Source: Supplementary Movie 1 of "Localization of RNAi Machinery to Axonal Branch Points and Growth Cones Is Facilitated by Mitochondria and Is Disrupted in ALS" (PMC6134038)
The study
The authors ask how microRNAs and the RNAi machinery are distributed and transported along the axons of cultured mouse motor neurons, and whether this differs in neurons carrying the ALS-linked hSOD1 G93A mutation.

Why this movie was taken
It is part of the live imaging of a synthetic, fluorescently tagged miR-124 in distal axons. Primary motor neurons from E12.5 mouse embryos were grown in microfluidic chambers that separate cell bodies from axons. After 5-7 days miR-124-Cy3 (red) was transfected on the cell-body side, and mitochondria were stained with MitoTracker Deep Red (shown in green). The distal compartment was filmed by spinning-disc confocal. The caption says the movie shows a motor neuron growth cone; the genotype is not given, but the movie is cited with the experiments before the mutant comparison, so probably wild type. Single merged panel, 100 frames, 3 s apart, clock 0 to 297 s. The white dashed outline and yellow arrowhead were drawn by the authors; the caption does not explain the outline. The scale bar length is not stated for the movie (10 µm in the related figure).

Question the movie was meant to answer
How do miR-124-Cy3 particles and mitochondria behave over time in the distal axon and growth cone, and how are their positions related?

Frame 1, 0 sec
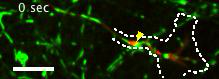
A motor neuron's distal axon ends here in a growth cone, the motile tip that steers outgrowth far from the cell body. The dashed line probably traces its border. Mitochondria normally travel along the axon's microtubules, driven outward by kinesin and back by dynein, and often park where ATP and calcium buffering are needed. MicroRNAs such as miR-124 act within Argonaute-containing RISC to repress mRNAs, so delivering them to the tip could allow local control of protein synthesis. miR-124-Cy3 was supplied on the cell-body side, so its presence here suggests transport down the axon. Cy3 reports the tagged synthetic RNA, though, not whether it is loaded into RISC.

At the start, elongated mitochondria lie in line along the axon shaft. At the growth cone neck, a bright miR-124 cluster, marked by the arrowhead, abuts and partly overlaps a mitochondrion. Farther in, a smaller miR-124 particle sits near a compact mitochondrion that has more miR-124 on its distal side, and fainter miR-124 streaks fan toward the periphery. The abundant MitoTracker signal outside the outline probably belongs to neighbouring neurites or cells. One of these runs obliquely into the neck without miR-124, so some mitochondrial signal beside the neck cluster may not be this axon's.

Such closeness could reflect tethering, shared transport, or simply crowding in a narrow process. Whether the partners move or stay together over time will help separate these.

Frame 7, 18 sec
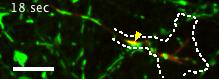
The neuron brings another miR-124 particle into contact with a mitochondrion inside the growth cone. The small particle lying proximal to the compact mitochondrion hardly advances until about 9 s, then moves distally over the next several seconds and abuts it by 15-18 s. The mitochondrion stays nearly in place, so here the miR-124 comes to a parked organelle rather than travelling with it. The short, hesitant run suggests motor-driven movement, but diffusion or cytoplasmic flow could also cover this distance, and contact does not prove tethering.

At the neck, miR-124 and mitochondrial signals overlap more from 3 s and remain together. Closer packing or slight reshaping could explain this, although misregistration between channels could contribute. In the axon shaft, a small mitochondrion between two longer ones appears to move distally and become indistinguishable from the distal one by about 9 s, through either close apposition or fusion. Weak miR-124 signal remains visible in the gap it leaves.

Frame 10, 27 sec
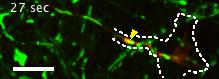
The neuron now pulls the miR-124 cluster and its overlapping mitochondrion back toward the cell body together. The pair holds at the growth cone neck until 24 s, then shifts proximally by about 1 µm at 27 s, if the bar is 10 µm, still overlapping. Fainter mitochondrial signal farther along the neck does not shift with it, so a general slide of the neck is unlikely. Dynein-driven retrograde transport is a plausible cause, but one short step cannot exclude local pulling or reshaping. Moving as a unit favours physical linkage or a shared carrier over chance crowding. The brighter mitochondrial signal left just behind the pair lines up with the neighbouring neurite that enters the neck, so it may belong to that neurite; a second mitochondrion of this axon, or a part left by stretching or division, would look similar.

Farther along the neck, another miR-124 focus becomes distinct at 24 s beside mitochondrial signal, by arrival, clustering or entry into focus. The miR-124 that reached the compact mitochondrion remains at its proximal end as that organelle looks more elongated. Diffuse miR-124 also spreads more broadly through the growth cone from 24 s, suggesting redistribution, although a focus change could contribute.

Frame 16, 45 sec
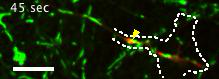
The growth cone redistributes its miR-124, drawing it from a broad fan into a narrow path along one side. The branch toward the upper lobe weakens, while signal reaches the distal corner by 36-39 s and forms a focus just inside the edge by 45 s. Microtubules that splay into the growth cone could guide this, as could actin flow or local reshaping; a change in focal plane might explain part of the fading. No elongated mitochondrion follows to the edge, so miR-124 can apparently occupy the periphery without one.

The neck pair does not continue toward the cell body. It stalls and then shifts slightly distally, still overlapping, so the earlier step was a brief excursion rather than sustained retrograde transport. The compact mitochondrion also keeps miR-124 at its proximal end, and this lasting contact favours tethering, though two parked neighbours would look alike. The second neck focus weakens only slightly and edges under 1 µm toward the cell body by 42 s, so it remains in the neck.

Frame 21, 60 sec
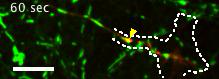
The neuron moves the neck pair toward the cell body again, and the partners change places without separating. At 45 s most miR-124 sits at the mitochondrion's proximal end. By 51 s miR-124 lies mainly at its distal end, and by 60 s the overlapping mitochondrion leads while miR-124 trails. The mitochondrion may have slid past the miR-124 or turned around it, which would suit a flexible tether better than a fixed one; a delay between channels could exaggerate the offset. The retreat is slow and stepwise, as if motor pulling were opposed by anchoring.

The miR-124 stretches toward the stationary mitochondrial signal in the neck at 54 s, then a gap opens by 57 s with a small miR-124 focus beside that signal. The cluster has probably divided, although a separate particle could have become resolved. If the stationary signal belongs to the neighbouring neurite, the small focus is merely next to it rather than associated with it.

Farther out, the focus near the growth cone edge disperses or retreats, so its stay was brief. The miR-124 beside the compact mitochondrion weakens but remains close as that organelle becomes rounder.

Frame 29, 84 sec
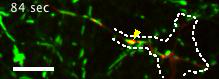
The neuron sends part of a shaft mitochondrion forward while miR-124 passes it in the other direction. From 63 s the shaft mitochondrion nearest the neck stretches more than 2 µm distally, if the bar is 10 µm. A gap isolates its tip at 78 s, and by 81 s the tip has left the shaft. Mitochondrial signal rises around the neck pair at 81 s and then farther along the neck from 84 s, by about the amount the shaft lost. The tip has therefore probably divided off and run some 9 µm in about 6 s, fast even for kinesin-driven transport. Meanwhile miR-124 appears just proximal to the neck at 75 s and moves back to the shortened mitochondrion's distal end by 84 s, as another focus brightens on its body. Dynein could carry it, so cargoes here move both ways at once.

In the growth cone, miR-124 and the compact mitochondrion move distally together. The miR-124 on that organelle's proximal side draws closer, mostly between 72 and 75 s, when the mitochondrion also shifts outward. This shared step favours linkage, although local cytoplasmic flow could carry both.

The neck pair pauses, then by 84 s shifts back distally while overlapping, so its retreat was another short excursion. Faint miR-124 again branches toward several parts of the growth cone, so its earlier confinement to one path was temporary.

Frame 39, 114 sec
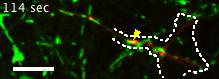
The growth cone now brings its compact mitochondrion back toward the neck while a miR-124 particle travels to it separately. The miR-124 on the mitochondrion's proximal side is lost by 90 s, so that contact was less durable than earlier notes implied. A focus appears at the lower edge by 93 s, possibly the same particle, and moves inward after 99 s. The mitochondrion retreats and elongates mainly after 99 s, reaching fainter mitochondrial signal, and by 114 s the particle lies against it. These converging paths favour repeated encounters, perhaps where microtubule tracks meet, over a permanent tether.

In the shaft, miR-124 resolves into foci at both ends of a mitochondrion by 93 s. The proximal one stays; the distal one is gone by 105 s, probably headed for the neck, where faint signal rises.

The neck pair holds, then its miR-124 extends distally by 114 s and rejoins the small focus. Diffuse miR-124 again favours the paths to the upper lobe and distal corner.

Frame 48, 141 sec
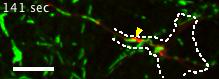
The neuron slides the neck pair's miR-124 along its mitochondrion while the mitochondrion stays in place. The signals overlap extensively until 126 s; by 141 s miR-124 has shifted about 1 µm distally, if the bar is 10 µm, uncovering the mitochondrion's proximal part until they meet mainly end to end. Because one partner moves and the other does not, passive drift of both is unlikely. A mobile attachment, or two cargoes using the same microtubule track, fits better. The small miR-124 focus farther along the neck is no longer separate from 120 s, and the main cluster then spreads over that place.

The compact mitochondrion rounds up but stays near the neck, and the particle that reached it remains at its distal side throughout. That encounter has therefore become a sustained pause, although co-parking is still possible.

In the shaft, miR-124 sits at a mitochondrion's proximal end until 138 s and lies near its distal end at 141 s, a shift of almost 2 µm in 3 s. One particle probably ran toward the growth cone, pausing beside mitochondria on the way. Faint miR-124 also appears farther up the axon by 138-141 s, which suggests continuing supply.

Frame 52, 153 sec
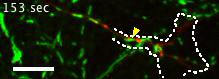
The neuron runs a shaft mitochondrion toward the growth cone while miR-124 sets off the other way. The proximal shaft mitochondrion advances about 3 µm between 141 and 150 s, if the bar is 10 µm, leaving a small piece of mitochondrial signal behind and reaching the short mitochondrion ahead. Weak miR-124 enters behind it and overlaps it by 150-153 s, possibly moving along with it. The mitochondrion nearest the neck hardly shifts. At 150 s a miR-124 focus appears at the neck entrance, and at 153 s it lies farther back, which suggests a fast retrograde run, perhaps on dynein. It probably left the neck pair, because the earlier shaft particle is still in place on its mitochondrion.

At the neck, the miR-124 cluster splits. It spreads back along the mitochondrion at 147 s, then separates by 150 s into a small focus toward the mitochondrion's proximal end and a larger cluster at its distal end. The association persists, but it looks more like several mobile particles sharing one organelle than a single fixed unit.

The compact mitochondrion changes from a compact patch to a curved, ring-like form by 153 s, and the particle on its distal side stays in contact, extending the pause. Diffuse miR-124 strengthens along the path to the upper lobe.

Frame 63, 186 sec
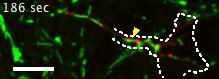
The neuron sends miR-124 rapidly back up the axon, independently of the shaft mitochondria. The focus just outside the neck at 153 s lies between the two shaft mitochondria by 159 s, passes the proximal one by 165 s and nears the edge of view by 174 s. The run covers roughly 10 µm in the first 12 s, if the bar is 10 µm, which suits dynein-driven transport far better than diffusion, then slows. The mitochondria do not follow, so this miR-124 needs another carrier. An acidic endosome or lysosome is a good candidate: in the study's LysoTracker movie, most moving miR-124-Cy3 in an axon overlaps such compartments. A weaker focus, split from the runner or a separate particle, trails behind until 174 s, then turns and moves distally toward the proximal mitochondrion. The earlier shaft particle steps to the distal end of the mitochondrion nearest the neck between 168 and 174 s.

In the growth cone, the particle beside the compact mitochondrion steps distally between 174 and 180 s, ending its long pause, while faint miR-124 remains behind. The mitochondrion extends the opposite way, meeting or overlapping mitochondrial signal in the neck. Their contact was therefore reversible. The neck pair barely moves, its main miR-124 cluster still at the mitochondrion's distal end, so anchored and mobile miR-124 coexist here.

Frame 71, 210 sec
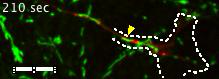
The growth cone draws its departed miR-124 particle back toward the compact mitochondrion. The particle returns in steps until about 198 s, then stalls and drifts slightly outward, still near the organelle at 210 s. Its last departure was therefore another excursion, as opposing motors on a shared track or a loose tether would allow. The mitochondrion also changes, its compact end thinning into a slanted, elongated form by 207-210 s.

In the shaft, miR-124 at the proximal mitochondrion's trailing end moves distally by about 1.5 µm, if the bar is 10 µm. That end draws in by about 1 µm over the same time, and the organelle closes the gap to the mitochondrion nearest the neck by about 198 s, so miR-124 stays in contact with it. This slow, coupled movement contrasts with the earlier fast run and favours linkage, although miR-124 could simply be queued behind it. Another miR-124 focus, at the distal end of the mitochondrion nearest the neck, slides back along it by 210 s.

At the neck, miR-124 spreads proximally over its mitochondrion by 195 s. The main cluster then sits slightly farther back as the mitochondrion stretches proximally, so the association stays flexible.

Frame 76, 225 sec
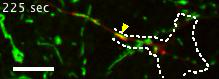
The neuron pulls the neck pair back toward the cell body as a unit. The miR-124 barely moves until about 216 s, then the pair retreats by roughly 3 µm by 225 s, if the bar is 10 µm, reaching the neck entrance. This average of about 0.4 µm/s suits dynein-driven transport. Most miR-124 trails at the mitochondrion's distal end at first, then the two overlap almost completely. Thin mitochondrial signal bridges the pair to the signal left in the neck at 216-219 s, and a gap opens by 222-225 s, so a stretched contact may have given way, although division or simple sliding apart would look similar. The mitochondrial signal farther along the neck does not retreat. Part of it probably belongs to the neighbouring neurite, but this longer joint run still strengthens the case for linkage or a shared carrier.

The compact mitochondrion gives up its slanted extension by 213 s and becomes round and dimmer as mitochondrial signal in the distal neck rises, so much of it has probably divided off or drawn back into the neck. The miR-124 particle beyond it stays close without following. In the shaft, one miR-124 focus remains at the proximal mitochondrion's trailing end, while another keeps sliding back along the mitochondrion nearest the neck.

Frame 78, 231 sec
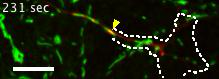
The neuron carries the neck pair out of the growth cone and into the axon shaft, extending the retrograde run that began around 216 s. The pair advances in both 3 s steps, covering nearly 3 µm in 6 s if the bar is 10 µm. At about 0.4-0.5 µm/s, somewhat faster than the preceding average, this suits dynein-driven transport. Unlike the earlier brief excursions, the run has not reversed, so whatever held the pair in the neck has probably released it, or dynein now dominates.

The partners still rearrange as they travel: miR-124 leads at 228 s, but by 231 s the mitochondrion extends ahead and miR-124 lies toward its distal part. A constant delay between channels would not easily reverse the order this way, so a flexible link or two closely packed cargoes fits better than a rigid attachment.

The mitochondria left in the neck stay put, as do the compact mitochondrion and its nearby miR-124 particle. Diffuse miR-124 also remains along the vacated neck, so only part of the local pool leaves with the mitochondrion.

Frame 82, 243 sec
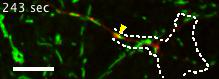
The neuron reverses the neck pair, so its retrograde run ends and the partners return together toward the growth cone. One more backward step by 234 s is followed by a steady distal run of roughly 3 µm in 9 s, if the bar is 10 µm, about 0.3-0.4 µm/s. This weakens my suggestion that an anchor had released or dynein had won. Kinesin regaining control fits, and elastic recoil remains possible. miR-124 reaches the mitochondrion's proximal end by 234 s, then trails during the return before overlapping it again by 243 s. Staying joined through a reversal favours linkage or a shared carrier over chance co-travel.

In the growth cone, the miR-124 particle moves inward from 237 s and touches the compact mitochondrion, which thins and elongates, so these two meet again.

In the shaft, the proximal mitochondrion draws back toward the cell body and parts from the one nearest the neck, so miR-124 is visible at their facing ends by 243 s. One focus follows the retreating mitochondrion's distal end. The other is the focus that had been sliding proximally along the mitochondrion nearest the neck. The mitochondria separate, yet each keeps miR-124 beside it.

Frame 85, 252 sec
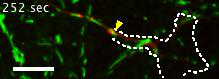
The neuron turns the neck pair back toward the cell body, so its return to the growth cone lasted only seconds. The pair takes its largest step by 246 s and then slows, covering about 2 µm by 252 s if the bar is 10 µm, and comes to rest just outside the neck. Sustained elastic recoil toward the neck would not pull this way, so the reversals look more like dynein and kinesin alternating on the same cargo. miR-124 again shifts along the mitochondrion, overlapping it by 246 s and then lying toward its leading, proximal end, which supports a flexible link.

In the growth cone, the miR-124 particle draws into a slanted streak against the distal end of the elongated compact mitochondrion, extending their renewed contact.

In the shaft, miR-124 persists at the facing ends of the two mitochondria. It grows clearer at the long one's distal end, so particles have probably paused there, although the narrow axon could simply crowd them together.

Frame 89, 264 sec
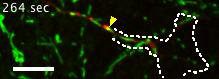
The neuron releases a mitochondrion from the distal neck toward the cell body. The mitochondrial signal there bulges backward by 261 s, and by 264 s an elongated mitochondrion lies separately in the neck, leaving a dimmer signal behind by about the amount that moved. A shift of several micrometres in 3-6 s, if the bar is 10 µm, suits dynein-driven transport; it could be a whole mitochondrion that had overlapped the neighbouring neurite's signal, or a piece freed by division. The neighbouring miR-124 particle stays near the growth cone, so their closeness did not commit it to travel along. Weak miR-124 near the departing mitochondrion could be the diffuse pool already in the neck.

The neck pair pauses with almost complete overlap until 258 s, then resumes moving toward the cell body, covering a further 1-1.5 µm. miR-124 takes the lead from 261 s, with the mitochondrion trailing in contact, consistent with a flexible link.

In the shaft, the proximal mitochondrion resumes its move toward the cell body and becomes more compact, its distal end drawing back more than 1 µm after 252 s. miR-124 overlaps it and remains at its distal end, while the other facing focus stays with the mitochondrion nearest the neck.

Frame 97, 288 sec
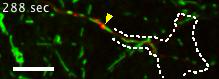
The neuron slides the miR-124 of the neck pair along its mitochondrion instead of moving both together. miR-124 stretches out and shifts about 1 µm toward the cell body by 279 s, if the bar is 10 µm, then stalls and rounds up by 288 s. The mitochondrion hardly follows, so extensive overlap becomes end-to-end contact, as a flexible tether under tension or separately driven neighbours would allow.

The mitochondrion released into the neck extends to meet the pair at 267 s, then draws back by 273 s and rejoins the distal neck signal by 288 s. Its departure was another excursion, though the brief contact might have left a piece with the pair. The miR-124 particle near the growth cone fades to a weak streak, probably by dispersal or leaving focus; bleaching is unlikely because the neck cluster stays bright.

In the shaft, the proximal mitochondrion and its miR-124 finish their shared retreat by about 270 s and then park. A separate focus moves distally by about 1.5 µm along the mitochondrion nearest the neck from about 276 s, with a brief step back at 285 s, and reaches the edge of the pair by 288 s. Retreating and incoming miR-124 thus converge on one short stretch.

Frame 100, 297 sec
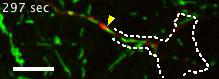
The neuron probably delivers more miR-124 to the neck pair, whose cluster lengthens after the incoming shaft focus reaches it by about 291 s. Merging is likely, though close packing would look the same. At 291 s a miR-124 focus also lies at the proximal end of the mitochondrion nearest the neck, while the focus in the gap between the shaft mitochondria dims and is gone by 294 s. The two coexist at 291 s, so the new focus could be part of the gap focus carried distally, or part of the incoming focus turning back; 3 s sampling cannot tell these apart. The mitochondria do not make either move. The pair stays nearly parked, its miR-124 touching the mitochondrion end to end.

In the growth cone, the weak miR-124 streak condenses into a focus by 291 s, and a second lies just proximal to it by 297 s. The earlier fading was therefore at least partly reversible dispersal or defocus. Mitochondrial signal shifts from there back along the neck, leaving the miR-124 behind.

The movie ends with both behaviours present: lasting but flexible contacts at parked mitochondria, and miR-124 that moves independently. This suggests mitochondria act more as stopping points than as obligatory carriers, but it does not establish tethering or RISC loading.

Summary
The motor neuron keeps a mobile pool of miR-124-Cy3 in its distal axon and growth cone, where particles run, pause and redistribute among mitochondria. At the neck, a miR-124 cluster stays with one mitochondrion throughout, apart from brief small separations. The pair makes short excursions until about 216 s, retreats to 234 s, reverses, then turns back at 243 s. By 297 s its miR-124 sits in the shaft, about 8 µm closer to the cell body if the bar is 10 µm. The partners repeatedly change order, and the miR-124 splits and probably gains incoming particles (150 s, 291 s). In the growth cone, particles meet the compact mitochondrion, leave and return. Other miR-124 moves without mitochondria, clearest when one particle runs toward the cell body at up to about 0.8 µm/s (153-174 s). Mitochondria also run alone or divide (78-84, 141-150, 264 s). Speeds and reversals suit dynein and kinesin on shared microtubules, but neither motor is labelled.

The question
The movie answers it partly. miR-124 and mitochondria are both mobile and often adjacent, but they are not obligatory travelling partners. Joint movement is clearest at 216-252 s, when the neck pair retreats, reverses and turns back together; a shaft mitochondrion also retreats with miR-124 at 252-270 s. The neck partners' changing order argues against a rigid attachment. Independent movement is clearest at 153-174 s, when miR-124 passes nearly stationary shaft mitochondria. Growth cone contacts at 90-114 and 174-198 s are reversible. Mitochondria therefore look like stopping points and occasional travelling companions. One narrow axon, with a neighbouring neurite entering its neck and no randomised control for chance overlap, cannot establish tethering, and Cy3 cannot show RISC loading or repression.

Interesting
First, the neck miR-124 slides along its mitochondrion without lasting separation (45-60, 126-141, 225-231 s). A flexible tether or a bridging endosome could do this. In the study's LysoTracker movie most miR-124-Cy3 particles overlap acidic compartments, and in retinal axons RNA-bearing late endosomes often pause on mitochondria, with contacts that can exceed 2 min [PMC6333918]. The sliding is fairly certain, its cause is not. Simultaneous imaging with Rab7 or LAMP1, and tether knockdown, would test it.

Second, the inner growth cone empties. Its miR-124 and MitoTracker signals both fall by about two thirds, far more than the roughly one fifth loss of MitoTracker outside, while miR-124 at the distal neck is maintained and faint miR-124 remains in the upper lobe. Small stationary mitochondrial spots stay visible, so defocus is not the main cause. Microtubules may have withdrawn, perhaps in a growth pause; labelled microtubules would help.

Third, mitochondrial pieces shuttle through the neck. The tip of a shaft mitochondrion separates at 78 s and reaches the distal neck by 84 s; signal enters there from the growth cone at 207-219 s, and a mitochondrion leaves again at 264 s. Signal lost in one place matches the gain in the next, so movement is fairly certain, but division versus separation of overlapping mitochondria is not. Photoactivatable matrix protein and labelled Drp1 would distinguish them.

